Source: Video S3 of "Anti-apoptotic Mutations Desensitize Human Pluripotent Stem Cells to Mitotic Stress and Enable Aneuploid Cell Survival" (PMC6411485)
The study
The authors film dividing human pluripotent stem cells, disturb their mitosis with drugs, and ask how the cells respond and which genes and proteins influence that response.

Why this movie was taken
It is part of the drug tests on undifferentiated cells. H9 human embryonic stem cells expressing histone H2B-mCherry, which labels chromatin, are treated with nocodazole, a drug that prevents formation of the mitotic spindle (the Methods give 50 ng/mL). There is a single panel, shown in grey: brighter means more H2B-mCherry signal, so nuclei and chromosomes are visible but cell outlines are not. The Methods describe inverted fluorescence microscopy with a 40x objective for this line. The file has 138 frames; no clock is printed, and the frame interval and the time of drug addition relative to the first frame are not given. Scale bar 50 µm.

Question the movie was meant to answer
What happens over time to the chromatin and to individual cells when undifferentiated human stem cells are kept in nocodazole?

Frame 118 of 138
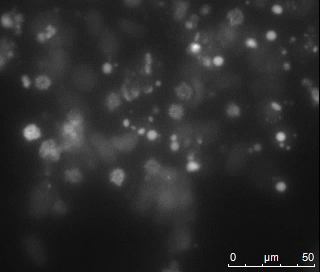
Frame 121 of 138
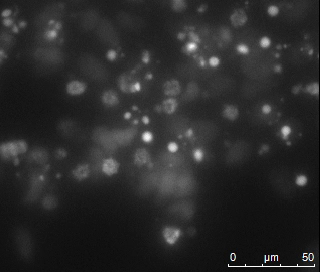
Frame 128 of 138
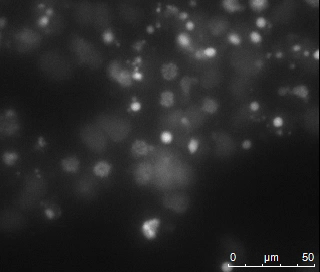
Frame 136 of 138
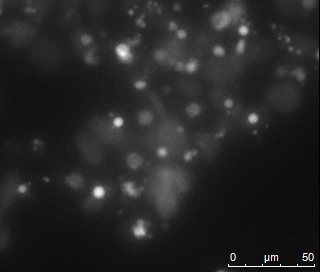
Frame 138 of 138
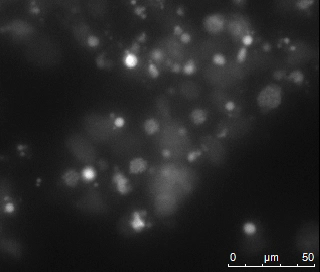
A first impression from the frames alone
After about 80 frames of arrest, one cell probably slips into a single smooth nucleus within a few frames. Condensed chromatin at 121 becomes a smooth disc at 122-123, spreads into an elongated sharp-edged body at 124 and is a dim oval by 125-126, with no split. A single dim nucleus remains there later without fragmenting. Slippage after spindle poisons often leaves lobed or micronucleated nuclei, so one smooth nucleus is notable and suggests that clustered chromosomes were enclosed together. It also shows that a cell can outlast the death response that kills many neighbours. Later focus is poor.

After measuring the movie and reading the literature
One arrested stem cell seems to escape mitosis
In a movie published to show human stem cells dying when a drug blocks their division, one cell stays arrested for about 80 frames and then appears to turn its condensed chromosomes back into one undivided nucleus, which is still visible when the movie ends.

What cannot be tested comes first: this is one H2B channel, with no cyclin B, lamin, DNA, pluripotency or viability marker and no z-stack. The finding is 1 cell in 1 nocodazole movie. The other two movies are untreated.

Nocodazole removes the spindle, so a cell waits with condensed chromosomes. It can then die, or slip, decondensing without dividing. The source paper says undifferentiated human stem cells do not slip. One cell in its Video S3 appears to do so.

The cell is a large dim nucleus at 31-35, enters prophase at 36-37 and stays compact from 38 to 121. At 122-123 the chromosome texture becomes a smooth disc, at 124 an elongated sharp-edged body, and from 125 one enlarging oval. Half-maximum area rises from 152 to 799 px and peak falls from 97 to 16 between 120 and 128. One blurred body remains at 138, without a visible split.

The first reader's refutation was a condensed cell leaving above an existing nucleus. The place occupied at 124 has no nucleus-like contrast at 121-123 (-1.8 to -4.7), then +21.1; a dim neighbour scores +8.4 to +10.1. An arrested neighbour loses only about 20% of its peak.

Three results count against a firm claim. Total signal is steady only with a half-maximum mask; a fixed aperture falls from 22768 to 8906. Because that aperture had doubled at condensation and ends at the pre-mitotic value, decondensation still fits, but chromatin loss is possible. The cell also moves about 39 px at 120-121, three times its earlier maximum step, as the colony tears; a swap would remove the 83-frame duration, not the exit. And no second clear exit appears among 41 viewed tracks, many broken or already dead. I put slippage at about 70%.

The mechanism is untested. A smooth outline in small widefield frames does not show that chromosomes were enclosed together or that micronuclei are absent.

The paper does not report this. Its text denies slippage in hPSCs, Fig 2F plots only time before death, and Fig 4C and S1 show no labelled 8N in H9 or hiPSCs. Those plots argue against common slippage with re-replication, but would miss one late cell.

Slippage is well known, including a shape change before one cell re-forms in HCT116, and the paper cites an earlier claim of escape in hPSCs. What is left is one probable exception, in that statement's own movie.

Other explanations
1. Condensed cell leaves and exposes an existing nucleus (about 10%). For: edge tearing, a one-frame shape change from 123 to 124. Against: the site test is negative at 121-123 with a working positive control, and 122-125 form graded intermediates. A nucleus hidden directly beneath the condensed cell, then shifting about 15 px, is not excluded.
2. Necrotic swelling or chromatin loss (about 13%). For: fixed-aperture signal falls by about 60% after exit, and half-maximum signal drops to 6285 at 130. Against: the end value equals the same cell's pre-mitotic value, the nucleus remains to 138, and the deaths seen here give compact bodies or fragments.
3. Defocus alone (about 5%). For: late sharpness falls. Against: neighbours stay bright and textured, and the 124 edge is sharp.
4. Identity swap at 120-121 (about 20-25%, separate from the list above): removes the duration, not the exit.
5. Spontaneously differentiated H9 cell that slips as RA-treated cells can: not excluded, no marker.
6. Local drug loss: unlikely, since other cells stay arrested; not tested.

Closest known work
Nearest opened: PMC6411485 (source). Same line, drug and movie; it says undifferentiated hPSCs do not slip and describes slippage in RA-treated hPSCs and mESCs. Left as new: one probable exception in an undifferentiated culture. It cites Mantel et al. 2007 as reporting that hPSCs escape mitotic arrest; I did not find or open that paper, so escape in hPSCs as such is already claimed.
PMC5081682 (opened, passages): H2B-DsRed HCT116 cells in paclitaxel change shape before decondensing, and most reorganise into one cell, others into fragments or multinucleated cells. Same: shape change then one undivided cell. Differs: cancer cells, different drug.
PMC9898288 (opened, passages): H9 lines in 50 ng/ml nocodazole, survival by flow cytometry; no slippage in the passages read.
PMC9520339 (opened, passages): fibroblast and cancer lines either die in mitosis or slip, with Bcl-xL biasing the outcome.
PMC3084750 (opened, passages): nocodazole arrest and apoptosis in hESC populations.
PMC6274067 (abstract only): review of cells after slippage.

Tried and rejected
Signal conservation as proof of slippage: weakened, because the fixed aperture falls about 60%.
My earlier wording that the site at 124 was black at 123: withdrawn. Mean grey there was 45.0 including the cell's edge; the proper contrast test is negative for a nucleus.
My earlier figure of 18 tracks lasting to the end: corrected to 11 of 41.
Survey for more slippage: none clear; no rate claimed.
Neighbour measurements that merged with bright bodies: not used; replaced by another control.
Global drift: steps under about 4 px, no jump at 121-124; sharpness falls after 127.
Exact ploidy: rejected. Interphase 10-90% range is 5002-11029, too broad, and the comparison depends on the mask.

